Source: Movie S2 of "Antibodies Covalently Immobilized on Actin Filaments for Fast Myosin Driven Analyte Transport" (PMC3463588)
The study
The authors chemically couple antibodies (anti-rabbit IgG) to actin filaments, let them bind a fluorescent antigen (rhodamine-labelled rabbit IgG), and test the filaments in an in vitro motility assay. There are no cells: purified rabbit skeletal muscle actin filaments lie on a glass surface coated with heavy meromyosin (HMM), a myosin II motor fragment that uses MgATP.

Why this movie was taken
It shows the same flow cell as Movie S1, in which MgATP was added, about 100 s later. It is a single greyscale panel viewed through two filter sets in turn. First comes the TRITC set, which shows the rhodamine-labelled antigen; during the second half the view is switched to the FITC set, which shows Alexa Fluor 488 phalloidin, a stain on all actin filaments. A brightness change at the switch is therefore a change of channel. The printed clock runs from 0.0 to 17.0 s over 86 frames, about 0.2 s apart. Scale bar 10 µm.

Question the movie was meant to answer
How are the antigen signal and the actin filaments distributed over the surface, how do the two channels compare, and what do the labelled objects do over time?

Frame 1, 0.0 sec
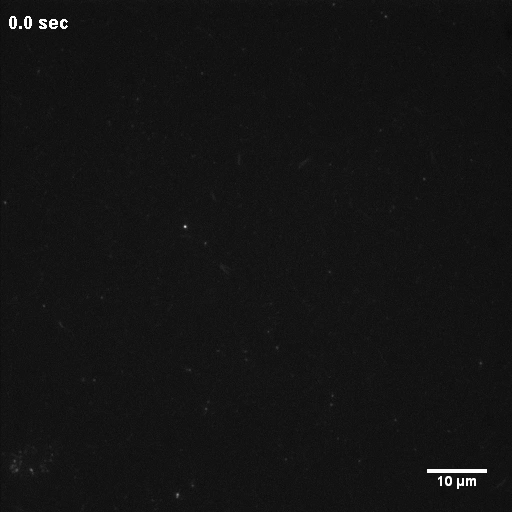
This is a muscle contractile system reduced to two proteins plus a cargo. HMM, the two-headed motor fragment of myosin II, is anchored to the glass. Each head binds actin, swings its lever as it releases phosphate and ADP, then detaches when it binds fresh MgATP, so many heads cycling out of step normally slide a filament along at several µm per second. Here the actin carries coupled anti-rabbit IgG, which should capture rhodamine-labelled rabbit IgG without blocking the face the motors grip. The experiment probes whether antigen stays on the filaments, and whether these still move, once ATP is present.

At this moment, about 100 s later than Movie S1, only the antigen is visible. It is sparse: isolated puncta, a few faint streaks about 1–2 µm long, and a loose cluster of dots several µm across near one edge. The brightest punctum and about a third of the others recur from Movie S1, so this is the same field, but the cluster was not there, so it landed or assembled in between. A streak could be a short filament carrying antigen along its length, or a single patch of antigen smeared by sliding during the exposure. The puncta could be antigen on stuck actin fragments, small aggregates, or IgG on the glass itself. This channel cannot show actin without antigen, and one frame cannot show whether anything is sliding.

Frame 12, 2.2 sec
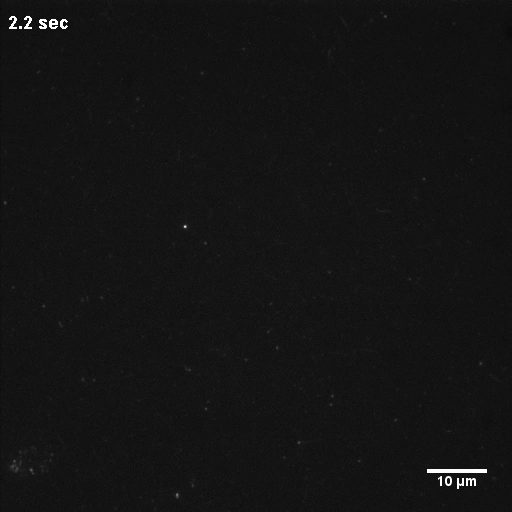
The HMM heads are cycling on ATP and sliding antigen-carrying filaments across the surface. Faint streaks of rhodamine-IgG that marked short filaments at the start have moved on: three followed through the centre of the field travel at roughly 9–12 µm/s, advancing along their own length on gently curving, diverging paths. This is what motors stepping along a polar actin track should produce. Bulk flow or stage drift is unlikely, because the puncta around them, including the brightest, hold their places. Since the antigen travels with the streaks, it stays attached during sliding, so the coupled antibodies leave enough of the motor-binding surface free.

Most puncta and the cluster near the edge do not travel; the cluster's dots only flicker. This antigen is probably stuck to the glass directly, or held on aggregates or fragments that heads cannot move, such as ones gripped by inactive HMM. Actin staining is needed to separate these.

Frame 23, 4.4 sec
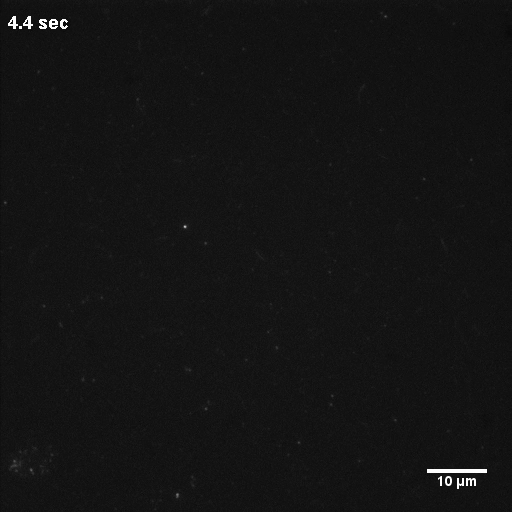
The HMM heads keep driving antigen-carrying filaments, and their paths now show how a filament steers. One filament, crossing the middle of the field at roughly 11–13 µm/s, bends sharply, follows the bend and then swings back the other way. Another, moving more slowly at about 6–9 µm/s, makes a U-turn without stopping. In other motility assays, the free leading tip fluctuates thermally until the next head binds it, and the rest of the filament is pulled along behind; that probably explains these turns. Both streaks stay visible for nearly 2 s, so their rhodamine-IgG survives turning as well as straight sliding.

The bright puncta still do not move, which again argues against flow. The cluster is less inert than I said: its brightest clump has gone from a ring of dots to a curved streak about 1.5 µm long, while neighbouring dots hold position. This could be a short filament moving while trapped or tethered there, though shifting aggregate material could look similar.

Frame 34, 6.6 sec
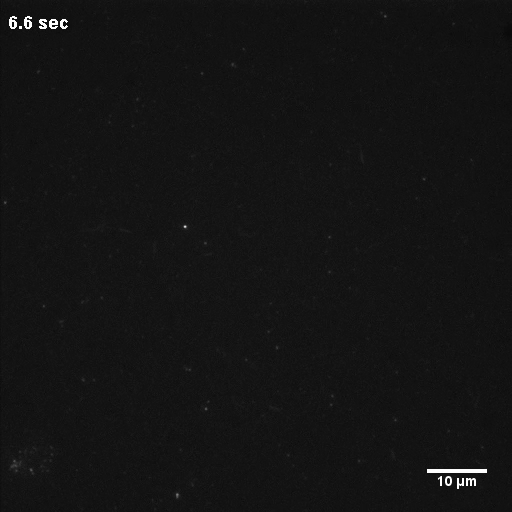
The HMM heads now show how far they can carry one cargo-bearing filament without interruption. The antigen streak that lay near mid-field at 4.4 s has slid about 20 µm, holding 10–11 µm/s along an almost straight path, so its heads keep their hold and no inactive head has visibly stalled it. It passes within about 2 µm of the brightest punctum, which does not move. That punctum is therefore firmly held and is not simply lying in a patch without working motors.

Another antigen-carrying filament is less fortunate. In the upper field a streak slides in from 5.2 to 5.8 s, about 1.5–2 µm per 0.2 s, and at 6.0 s it is a compact spot that then stays in place. It has probably snagged on an inactive head or on surface-bound antibody. Its streak shape while moving and compact shape at rest also suggest that much of the streak was motion during the exposure, not antigen spread along a long filament. A far brighter spot seen only at 5.6 s is probably a camera hit.

The cluster's curved streak has broken back into an irregular clump without travelling. That weakens my trapped-filament idea: fluctuating aggregate or image noise would explain it as well.

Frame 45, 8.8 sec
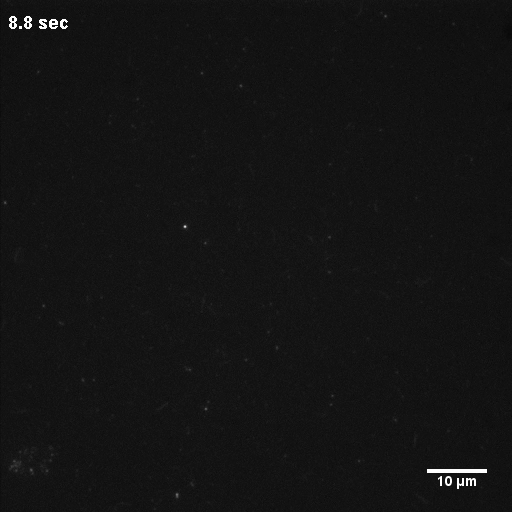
The HMM heads are still sliding filaments at full speed. One antigen streak, followed from 7.6 s, travels about 13 µm in 1.2 s (roughly 11–12 µm/s) along a gently bending path. It passes within about 2 µm of a pair of puncta that do not move, so working heads lie close to fixed antigen there too.

Stationary and moving antigen are not strictly separate groups. The filament that stopped at 6.0 s stays compact until 6.8 s, stretches into a streak at 7.0 and 7.2 s, and is compact again by 7.4 s about 3.5–4 µm away, where it stays put. Because the moving streak joins the two resting places, this is one short fragment that was released, slid and was caught again. Inactive heads, or antibody or antigen touching the glass, could each hold it briefly. Another punctum disappears by 7.0 s, through bleaching, release or movement.

The cluster only flickers in place. The view still shows antigen only, so bare actin remains unseen.

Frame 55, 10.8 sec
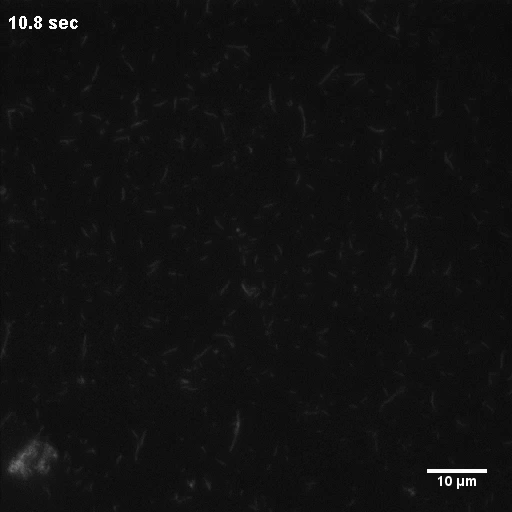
The view now reports actin, and it shows that the HMM surface holds far more filaments than the antigen revealed. Until 10.4 s rhodamine-IgG looked as before, with puncta fixed and one faint streak sliding about 6 µm in 0.6 s. By 10.8 s Alexa 488 phalloidin shows about two hundred filaments, mostly 1–4 µm long, though sliding during the exposure could lengthen them. Most therefore probably carry too little antigen to detect, or none.

The edge cluster proves to be a dense, lobed actin mass about 8 µm across, with a thin filament apparently projecting from it. This favours the tangle I first suggested over a clump of antigen alone. IgG could have bridged antibody-bearing filaments, though aggregation before binding would also explain it.

Several fixed puncta also lie on actin. Both members of a close pair do, one of them on a bright star-shaped spot, and a faint actin rod marks the place where the stop-and-go antigen fragment came to rest at 7.4 s. Even the brightest punctum has weak actin at its position, though a filament passing there confuses the view. Some fixed antigen is therefore probably cargo on stuck actin fragments, not IgG on bare glass. One actin frame cannot show which filaments move.

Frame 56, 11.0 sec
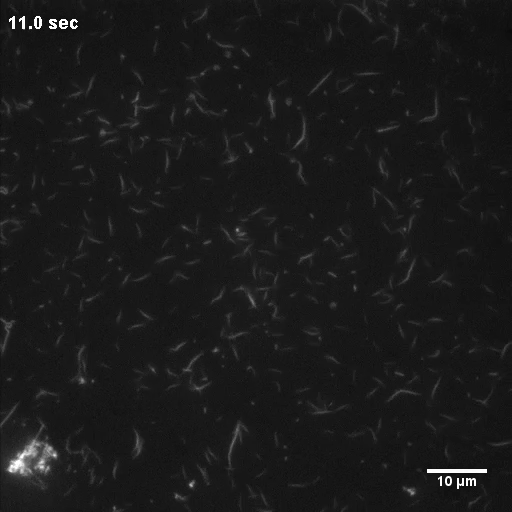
The HMM heads are driving actin that earlier looked invisible, and filaments slide as fast as the antigen streaks did. One long curved filament in the upper half of the field shifts about 1.5–2 µm along its own length in 0.2 s (roughly 8–10 µm/s). Another, straight before, now turns a corner at one end, as if its leading tip had swerved and the rest were following. A third advances a similar distance toward a stationary actin spot. These are single-step estimates, and sliding during each exposure stretches the filaments.

The rise in phalloidin signal is almost certainly the filter change finishing, not actin arriving. The number of filaments stays near two hundred while their typical visible length rises from about 1.5 to 2 µm, so the dim first view shortened filaments more than it hid them. It remains likely that most carry little or no detectable antigen.

The edge mass keeps its outline while nearby filaments change position. It now resolves into bright, knotted lobes, and its projecting filament shows a kinked tip. Motors pulling on entangled or cross-linked filaments of mixed polarity would probably cancel out.

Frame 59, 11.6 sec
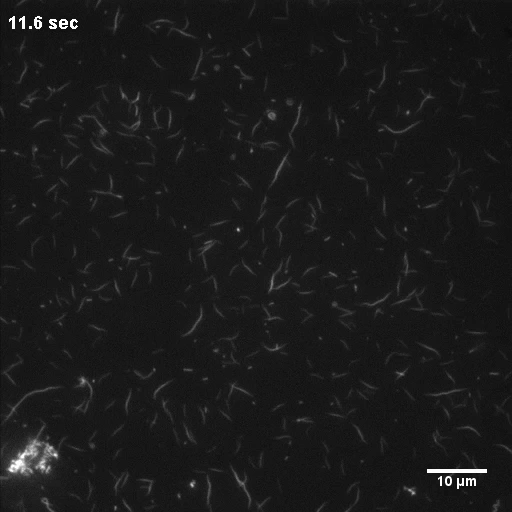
The HMM heads are moving most of the actin, and long filaments now give multi-frame tracks. One about 10 µm long enters beside the edge mass and arcs toward the stationary star-shaped actin spot, its front covering about 8 µm in 0.6 s (roughly 12–13 µm/s). This matches the antigen streaks, so conjugated antibody and cargo probably impose little drag. A filament that lay on one side of the star-shaped spot now trails from its other side, having probably slid past.

A minority of the actin does not move: many short rods and spots, about 1–1.5 µm or less. These account for much of the fixed antigen. Of the 40 brightest antigen puncta outside the mass, about 24 lie on stationary actin, where chance would give about one. The brightest is among them, so I now think it sits on a small stuck actin fragment. Heads that bind actin but no longer respond to ATP are a known obstacle in this assay (PMC6494787), and antibody on the glass could also hold fragments.

In the upper field a filament about 4 µm long at 11.0 s is replaced by 11.2 s by a hollow ring of actin little more than 1 µm across, which then stays in place. Its front probably stalled or met its own tail, so the motors wound it into a loop. The mass keeps its shape and its projecting filament barely shifts.

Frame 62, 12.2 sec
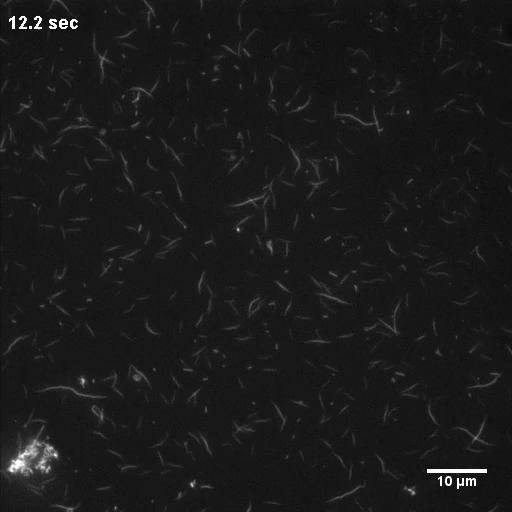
The HMM heads keep pulling both long filaments and short ones past fixed material. The long filament beside the edge mass advances another 7–8 µm in 0.6 s (about 12–13 µm/s), passing within 2 µm of the star-shaped spot without slowing. The filament that trailed from that spot is no longer attached, so it more likely slid past than pivoted there.

A second long filament, near mid-field, turns: its front swings aside at a corner, and its rear follows round at about 11 µm/s. This is tip-led steering again, now on stained actin. A short filament slides along or over the bright fixed spot nearby without stopping, so contact alone does not trap actin.

Loops of actin prove to be brief states. The ring in the upper field has a straight strand beside it at 11.8 s and is gone by 12.0 s, so it probably opened and slid away. Two more small rings appear in the lower left field at 12.0 s, and one has grown a tail by 12.2 s.

Short rods stay in place, probably gripped by inactive heads. Filaments reach the edge of the mass, so working motors surround it, yet its lobes do not shift. Its projecting shaft also stays, but the kink is gone: either the free tip moved, or the kink was a passing filament that I mistook for part of it.

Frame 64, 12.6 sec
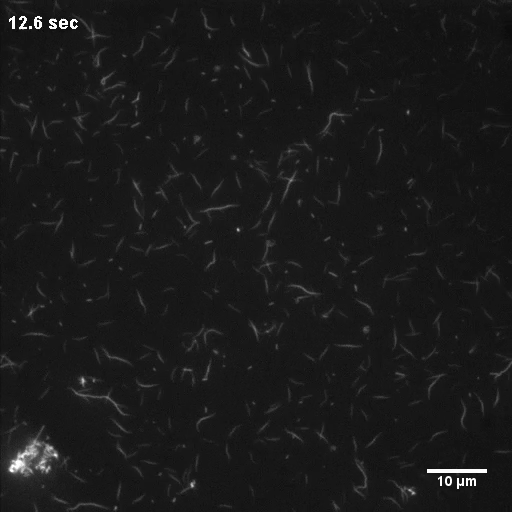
The HMM heads keep filaments sliding at full speed while holding each one to the path its tip has chosen. One long filament in the upper field turns its leading end through roughly a right angle within 0.4 s. The corner hardly moves as the rear feeds through it, as expected if heads on both sides of the bend hold the filament and pull it along. In other work, free actin is stiff over micrometres, so such a tight corner probably needs that hold.

The long filament beside the edge mass, now bending away from its earlier line, and another near mid-field travel in nearly opposite directions, each at about 12–15 µm/s. That again excludes flow.

Several short rods stay fixed, and the mass does not shift. Its projecting shaft remains straight after the neighbouring filaments have gone, so the earlier kink was probably a passing filament. The steady tip suggests that the shaft is bound to the glass by inactive heads and not swinging free.

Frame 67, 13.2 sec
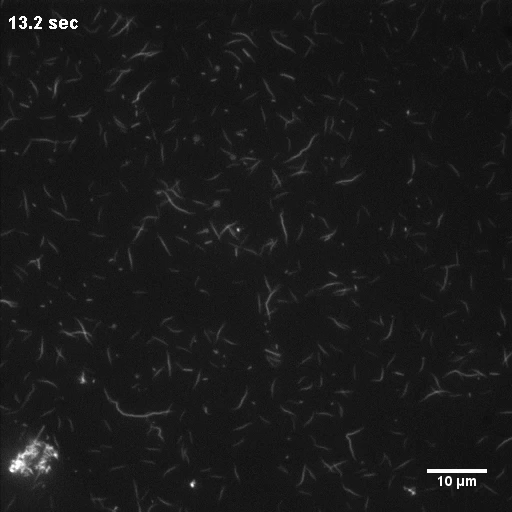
The HMM heads keep most filaments sliding at full speed, and curvature here follows the steering of the tip. Near mid-field a filament about 5 µm long swings from sideways travel to nearly perpendicular over 0.6 s. Its front covers roughly 7 µm (about 11–12 µm/s), so turning costs little or no speed. The long filament beside the edge mass curves more gently, its front veering while its rear still enters the bend, at about 10–13 µm/s.

Another long filament slides about 8 µm the opposite way, crossing at least one neighbour on its path. It emerges still moving and keeps a similar length, which supports the earlier view that contact rarely cross-links these filaments, although overlapping tracks make individual crossings hard to resolve.

Short rods and the bright fixed spot stay put as filaments pass nearby. The mass and its straight shaft also hold. New thin actin beside and below the mass could be passing filaments or parts projecting from it.

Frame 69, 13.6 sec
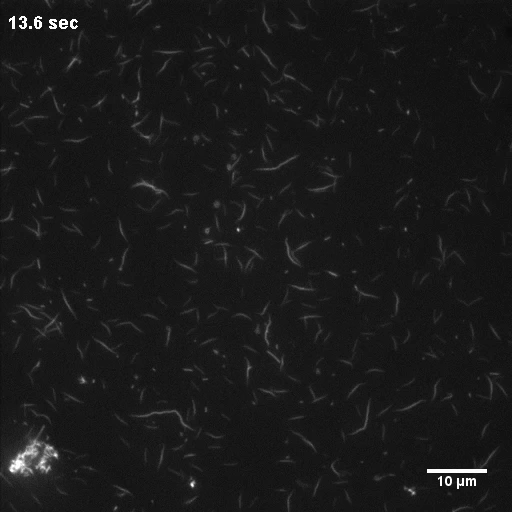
The HMM heads keep filaments sliding, and the long filament beside the edge mass shows that a bend belongs to the path, not to the filament. Its rear leaves the earlier curve and straightens, while its tip veers the opposite way and starts a new corner. It covers roughly 4.5–6 µm in 0.4 s (about 11–14 µm/s), with no sign of slowing. The changing shape argues against a fixed kink made by coupled antibody.

Near mid-field, a sliding filament and a shorter one briefly meet in a V, then separate within 0.2 s. The longer one continues at about 12–14 µm/s with its tip turned slightly, so this contact forms no lasting link, though a passing nudge is possible.

The thin actin beside and below the mass at 13.2 s has gone, so it was probably passing filaments. The main lobes and straight shaft hold, still consistent with anchorage; another faint strand now lies beside the shaft.

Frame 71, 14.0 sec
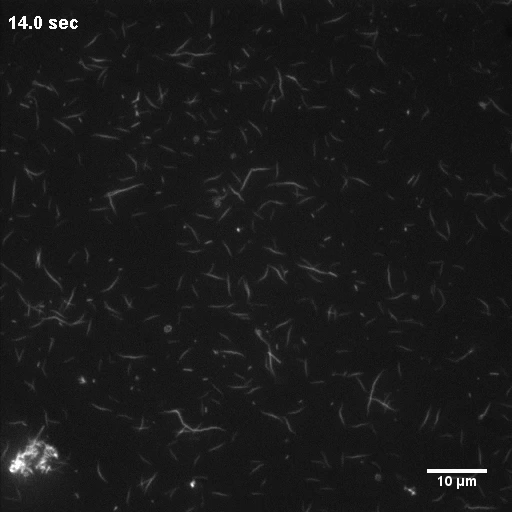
The HMM heads feed filaments through turns that stay put on the glass. The long filament near the edge mass now has two opposite bends at once. Its front runs straight beyond the second bend while its rear enters the first, and it covers 5–6 µm in 0.4 s (about 13–15 µm/s). Heads along the whole path are probably holding each bend. A filament in the upper field turns by about 60° in the same way, its rear following at about 13 µm/s.

The heads also wind one filament into a closed loop. Left of mid-field, a filament that was sliding along its own axis has shortened by 13.6 s, with a knot at its front. By 13.8 s only a hollow ring little more than 1 µm across remains there, and it stays in place. The ring's stain is close to the straight filament's, so it is probably the same actin wound round once. The tip was probably caught, or swerved until it met its own tail. Free actin is stiff over micrometres, so such a tight curve probably needs heads to push the filament and hold it down.

The faint strand beside the mass's shaft has gone, so it was probably another passing filament. The shaft and main lobes hold.

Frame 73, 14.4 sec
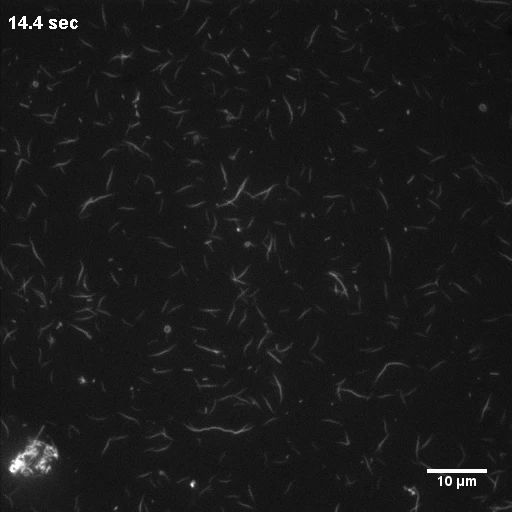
The HMM heads carry filaments through bends and out again, so each corner disappears as the tail clears it. The long filament near the edge mass shows both bends relaxing: its rear slides down through the first one, leaving the whole 11 µm filament nearly straight and only slightly wavy by 14.4 s. Its front covers about 5 µm in 0.4 s (roughly 12–13 µm/s). The upper-field filament does the same, pulling its tail straight while its tip swings into a new turn.

In the lower field, two overlapping filaments separate. One slides up and away at about 11–13 µm/s, turning its tip sharply, while the other moves off sideways, so this crossing made no lasting link.

Holding is reversible too. The actin rod at the place where the antigen fragment stopped at 7.4 s, present in every actin frame so far, is gone by 14.2 s. It is probably that same fragment, freed after nearly 7 s.

The coiled filament left of mid-field keeps its ring shape. A second ring, far across the upper field, has a short tail at 14.2 s and is closed by 14.4 s, so it is probably another filament curling onto itself. The mass, its shaft and several other rods stay put.

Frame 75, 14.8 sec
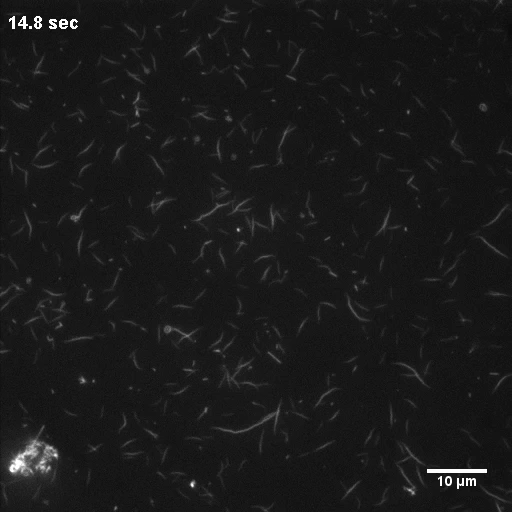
The HMM heads wind another filament into a coil. In the left mid-field, a filament about 6–7 µm long slides front first to one spot by 14.6 s. By 14.8 s the front is still there but has become a small knot with a shorter straight tail behind it. Heads along the rear evidently kept pushing after the tip was held, probably by an inactive head or by coupled antibody stuck to the glass. A freely sliding filament would have kept its length.

The ring left of mid-field that closed at 13.8 s stays where it is, still about 1 µm across. A straight filament now lies against it and looks like a tail, but the ring was closed before this filament arrived, so the two are probably separate. The ring in the upper field also stays closed.

Two nearby filaments slide toward each other at about 10–12 µm/s, meet in a V and then cross in an X, so contact did not stop either one. The long filament that passed the mass advances another 5 µm, its front curving aside. The mass and shaft hold.

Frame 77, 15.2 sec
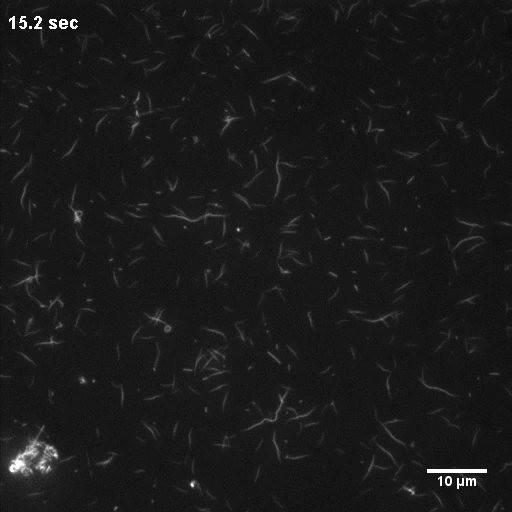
The HMM heads slide a filament straight past the ring left of mid-field. The filament, about 5 µm long, keeps its length while its front goes from the ring to about 5 µm beyond it in 0.4 s (roughly 13 µm/s). The ring stays closed and in place after most of the filament has passed, so the two are separate, and sliding actin neither joins the coil nor drags it open.

The ring in the upper field shows how a coil ends. At 15.0 s it has a short straight tail, and by 15.2 s it has gone and a nearly straight filament lies in line with that tail. Its tip probably swerved or broke free, and the heads then pulled the rest out along the new path.

The knot in the left mid-field has taken up its tail and is a compact, double-lobed coil in the same place, touched by passing filaments.

The long filament that passed the mass feeds round a new corner at about 12 µm/s. Another about 10 µm long slides through wave-like bends that barely move on the glass, again indicating tip-led steering. The mass and shaft hold.

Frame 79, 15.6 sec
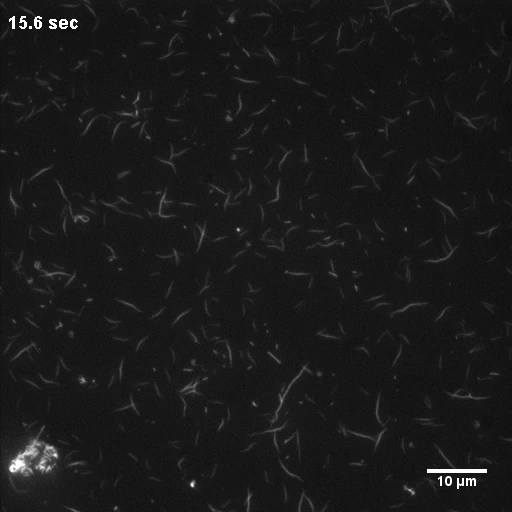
The HMM heads straighten a ring of actin into a sliding filament. The ring left of mid-field, closed since 13.8 s, is a hook with a straight arm by 15.4 s. By 15.6 s it has gone, and a nearly straight filament about 3 µm long lies just beyond, with about the same amount of stain as the filament that wound up there. It was therefore one filament held in a coil for about 1.6 s, either chasing its own tail or pinned at its tip, until the tip swerved outward or came free. Heads must be able to hold actin in a very tight curve. The coil farther up in the left mid-field also loosens into an open loop but stays in place. Another small ring appears nearby where filaments had been crossing.

The wave-shaped filament turns through about a right angle, its rear feeding round a corner that stays put. The long filament that passed the mass straightens at about 11–12 µm/s. The mass and shaft hold; a new faint strand below is probably passing.

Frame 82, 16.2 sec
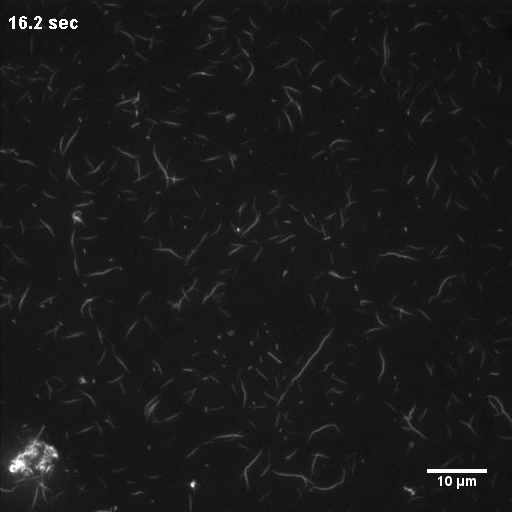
The HMM heads hold a loop of actin in the left mid-field in one place while it keeps changing shape. The open loop seen at 15.6 s becomes a hook, then a closed ring about 1 µm across by 16.0 s, and by 16.2 s it has forked strands at its base. This fits a filament whose front is caught, by an inactive head or by its own antibody, while active heads behind push it into a coil. Unlike the ring that opened earlier, it has not escaped. The newer ring nearby is gone by 15.8 s and loose filaments lie in its place, so it was probably a coil that opened quickly, though crossing filaments could look similar.

The long filament that passed the mass slides on through the lower field, about 7 µm in 0.6 s (roughly 12 µm/s), its rear drawn out of the last corner until it is nearly straight. It briefly looks about 15 µm long because a second, dimmer filament follows close behind its tail. It has now slid for more than 4 s among fixed rods, so stuck heads along its path impose no obvious drag.

Several strands now fan out below the mass. Earlier ones left quickly, so these are probably passing filaments, though attached ends are possible. The shaft and main lobes hold.

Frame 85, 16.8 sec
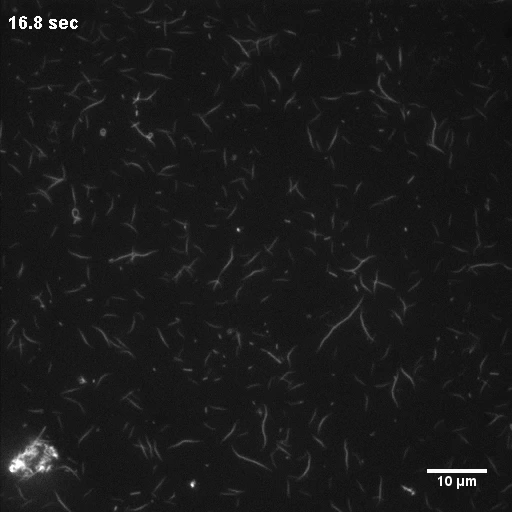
The HMM heads buckle a sliding filament without stopping it. In the upper left field, the front of a filament about 7–8 µm long reaches a small fixed actin rod by 16.4 s. Over the next 0.4 s its rear keeps arriving while a small loop bulges out at the rod, but a straight front part also emerges on the far side and is about 3–4 µm beyond the rod by 16.8 s. The rod, or an inactive head holding it, probably slowed the front briefly, so that slack pushed from behind escaped as a loop. The front was not trapped.

Nearby, a short filament sliding at 16.4 s shortens with a knot at 16.6 s and is a closed ring by 16.8 s. It carries roughly the stain of the straight filament, so it probably curled onto itself.

The loop in the left mid-field compacts, then reopens with a straight arm pointing opposite to its 16.4 s tail. It stays in place, so it is still probably pinned and driven.

The long lower-field filament slides on at about 11–12 µm/s. The strands below the mass have gone, confirming that they were mostly passing, while its lobes and shaft hold.

